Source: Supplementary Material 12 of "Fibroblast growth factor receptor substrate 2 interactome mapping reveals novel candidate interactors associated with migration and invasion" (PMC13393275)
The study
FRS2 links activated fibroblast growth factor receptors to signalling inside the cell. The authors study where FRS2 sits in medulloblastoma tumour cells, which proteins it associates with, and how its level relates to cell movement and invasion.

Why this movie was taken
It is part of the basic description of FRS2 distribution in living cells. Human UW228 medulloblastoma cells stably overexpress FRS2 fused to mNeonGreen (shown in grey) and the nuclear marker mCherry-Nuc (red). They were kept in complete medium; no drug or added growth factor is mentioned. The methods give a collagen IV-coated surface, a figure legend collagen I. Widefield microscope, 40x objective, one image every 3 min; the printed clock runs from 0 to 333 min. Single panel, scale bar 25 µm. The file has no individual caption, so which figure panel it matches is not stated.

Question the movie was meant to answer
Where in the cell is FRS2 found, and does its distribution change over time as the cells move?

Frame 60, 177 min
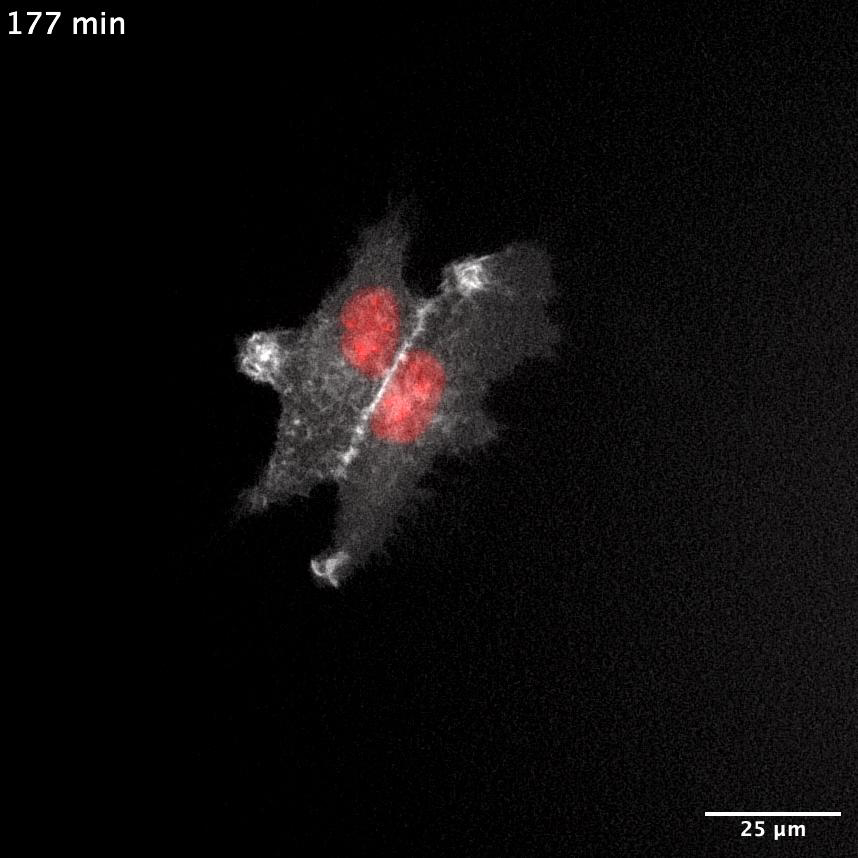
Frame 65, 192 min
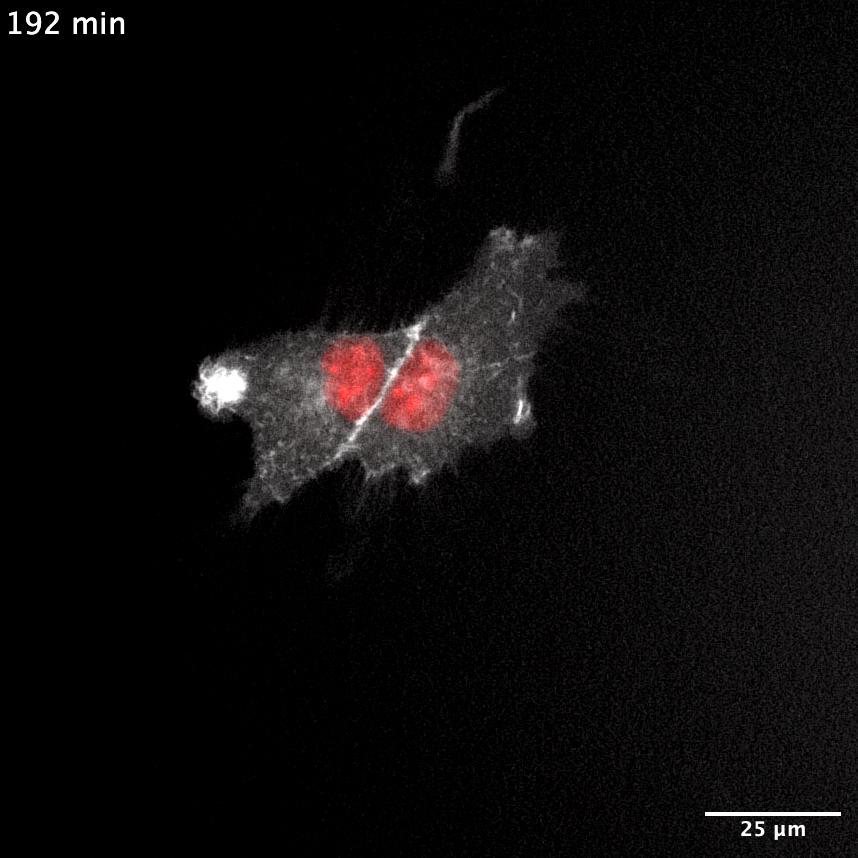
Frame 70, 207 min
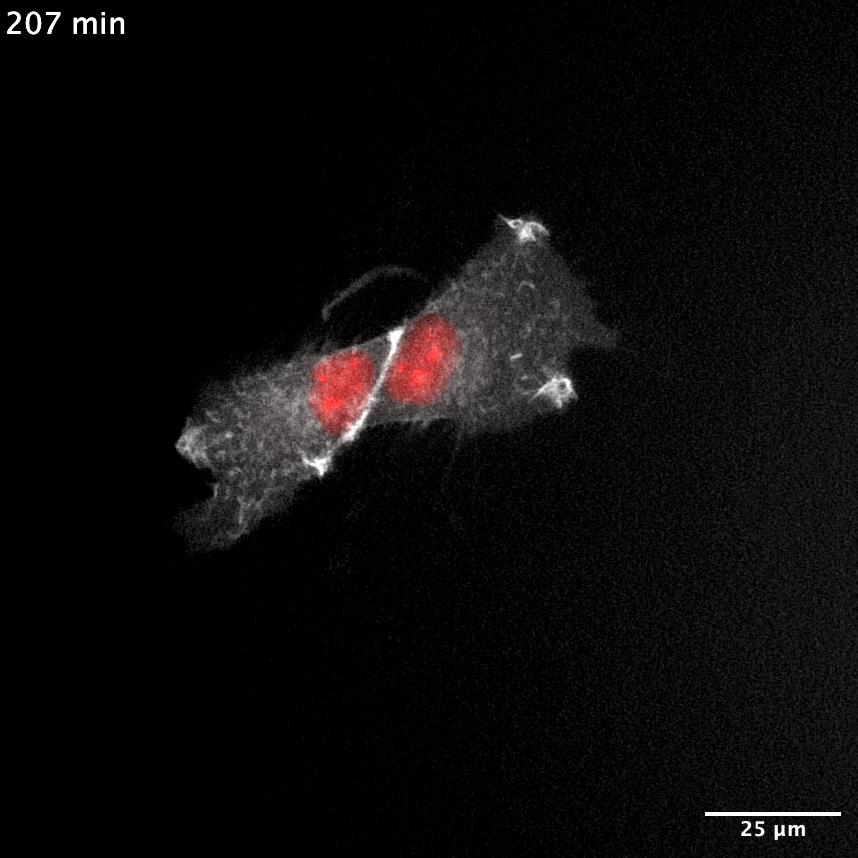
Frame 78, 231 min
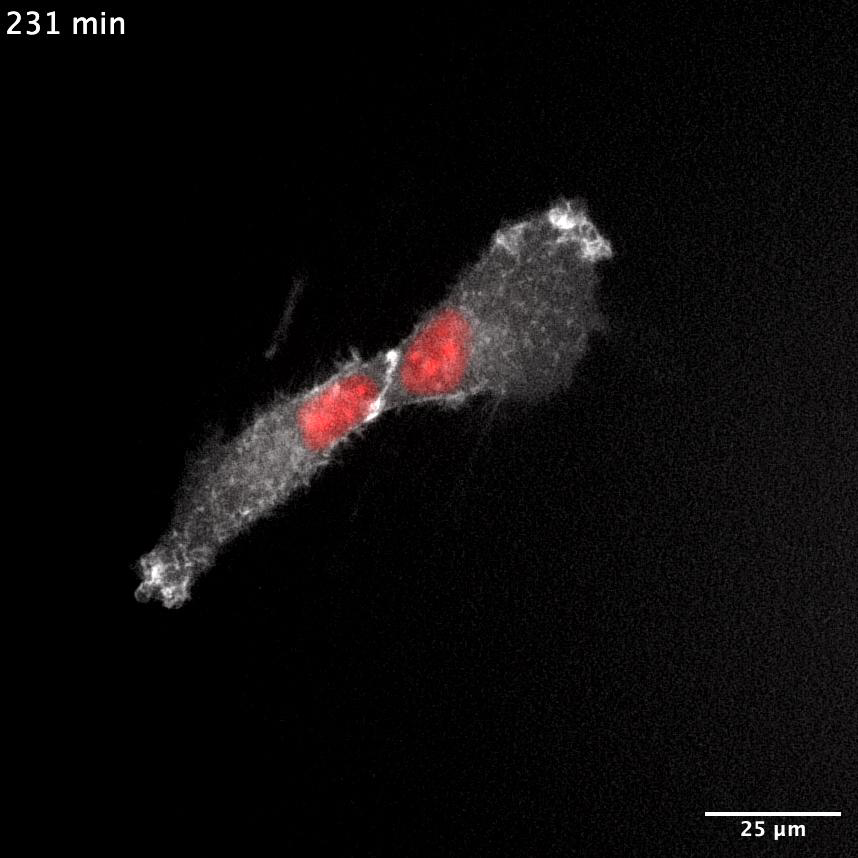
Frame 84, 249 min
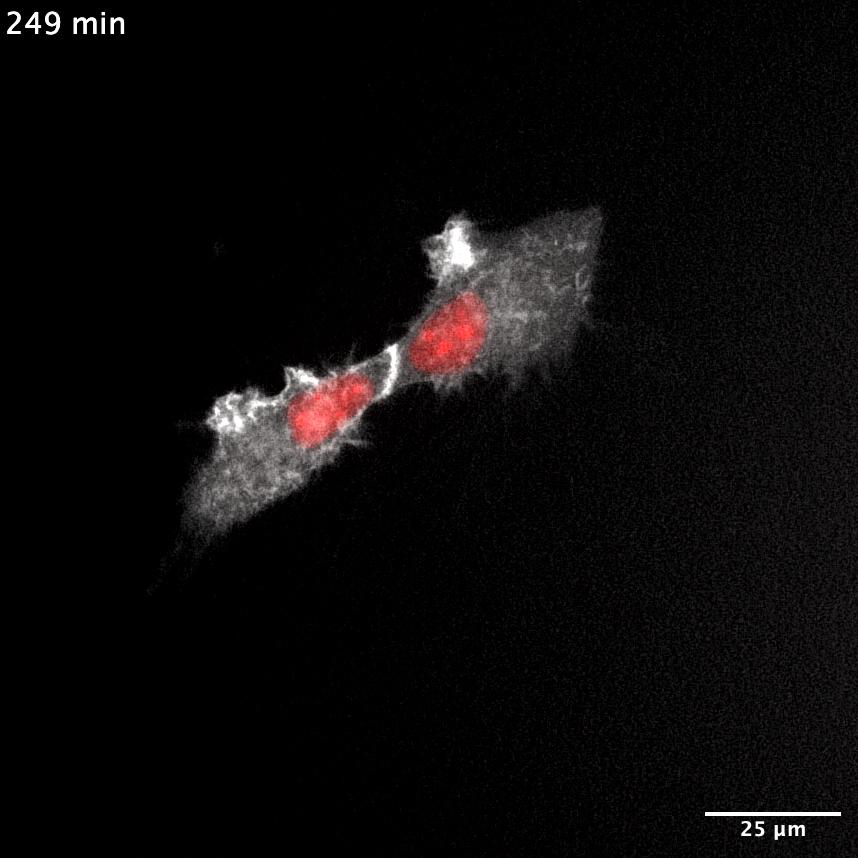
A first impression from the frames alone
FRS2 signal per unit length of the contact rises as the contact shrinks. Seen: the line is thin, beaded and moderate at 171-177 min, but a short, continuous, very bright bar at 249-264 min, comparable in brightness to the ruffle knobs. The notes estimate about twice the signal per micrometre at similar width, after an early phase of nearly constant total. Two apposed membranes explain about a doubling over one membrane, but not a further rise in a contact that stays two membranes thick. Inference: the contact wall grows taller or folds as it is gathered, or FRS2 is retained or recruited with receptors or cadherins while other membrane leaves. FGF receptors are known to associate with N-cadherin in other cells, so a contact-held FRS2 pool is plausible but not shown. One weakness is the baseline: at 171 min the outer part of the line runs along the spread cell's lobe and may be free-edge ruffle.

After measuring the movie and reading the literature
One shrinking cell contact brightens, cause untested
In one of three measurable cell pairs, the seam between two tumour cells became about twice as bright per micrometre in tagged FRS2 as it shortened threefold, while its total signal fell slightly; a taller seam could explain this, but its height was not measured.

The test that would decide the cause, wall height or a neutral membrane marker, cannot be run on this single-plane widefield movie. What follows is one event in one cell pair, and it repeated in 0 of 2 other measurable contacts.

Two medulloblastoma cells share a seam marked by FRS2-mNeonGreen. From 177 to 261 min the neck between them narrows and the seam shortens from about 29 to 9 µm. The brightening is real: signal per µm rises 2.25-fold, or 2.55-fold by a fit that ignores clipped pixels. The last frames are partly clipped, so the plain figure is a lower bound. Flank, pair total and nuclear sharpness are stable, so bleaching and focus are unlikely causes.

The first account needs two corrections. The line broadens, from about 1.2 to 1.5-2.0 µm. And total seam signal falls to 0.75-0.85 while length falls to 0.33: the seam concentrates signal but gains none over this window.

Length is not the only control. At about 10 µm the signal per µm was 229, 326 and 253 at three times, highest when the pair was most contracted. A second shortening late in the movie, while the cells spread, gave no rise (219 then 220).

The simplest reading is a taller wall as the cells contract. With the flank as a two-membrane reference, equivalent height rises from 1.9 to 4.6 µm, about that of a semicircular neck 9 µm wide, and equivalent area falls from 55 to 42 µm². Several measurements count against it: the flank does not brighten, signal over the nuclei falls slightly, side edges rise little, and equivalent area rises from 32 to 42 µm² at nearly constant length between frames 80 and 88, to 1.2-1.3 times the half-disc estimate. FRS2 retention or recruitment is therefore not excluded, though cell area fell in the same minutes.

Of the other two contacts, one showed no relation (clipped, bleaching) and one dimmed as it shortened, even relative to its flanks.

The source paper reports FRS2 at contacts and shows one still (Fig. 2J); I found no measurement over time or length. The nearest paper opened, on fly amnioserosa, shows cadherin density and junction height falling as contacts lengthen (PMC3817131). What is left as new is a single FRS2 example of that kind.

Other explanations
1. FRS2 retained while other membrane leaves, or newly recruited, through FGFR, cadherin or TJP1 (about 20%). Untested. For: from frames 78-83 to 84-91 signal/µm rises 1.4x at nearly constant length (10.4 to 9.3 µm), with frame totals up from about 2,000-2,800 to 2,500-4,200; flank flat; the source paper shows TJP1 near FRS2 at contacts. Against: pair area falls over the same frames; total over the whole window falls 15-25%; Material 13 goes the other way.
2. Ruffles or membrane folds collapsing onto the contact (about 15%). For: the line widens and ruffles touch its ends at frames 88-92. Against: the middle 40% of the line gives the same ratio.
3. Display scaling, focus or bleaching (about 5%). Against: stable flank, pair total and sharpness; clipping only lowers the late value. The authors adjusted brightness and contrast and the background level falls during the movie (6.3 to 2.3), so absolute linearity is not guaranteed.
4. A tilted wall alone: rejected as the whole cause, because tilt widens the line without raising its integral.

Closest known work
Nearest, opened: PMC3817131 (passages). Drosophila amnioserosa contacts lengthen about 2x, total DE-cadherin rises only about 1.5x, local intensity falls about 50% and junction height falls. Same: line density moves opposite to length, total not strictly conserved, height changes too. Differs: lengthening, embryonic epithelium, a cadherin. Left as new: only that one FRS2-mNeonGreen contact in UW228 cells behaved this way once.
PMC6291457 (passages): stretch lowers E-cadherin density; junctions with excess material ruffle and removal increases. Same kind of relation, other protein and tissue.
PMC6481720 (passages): stretched S180 doublets recruit actin while a GAP-43 membrane marker does not rise; shows the control missing here.
PMC6786859 (search abstract only; not opened): N-cadherin binds FGFRs and reduces their degradation in neurons, so a held FGFR pool is plausible.
No paper on FRS2 density against contact length was found in these searches.

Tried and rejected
Nucleus pairing failed in a check when nuclei merged; replaced by k-means. A check failed on a background percentile; rerun as a check. Length as sole driver: rejected (229-326/µm at equal length; frames 97-106 shorten without a rise). Strict conservation: rejected, total drops 15-25%, then reaches about 5,300 at frames 92-93 when a ruffle joins. Similar width: rejected. Free-edge baseline artefact: rejected. Nuclear area as a height proxy added nothing. Not possible here: z-height, membrane marker, photobleaching.

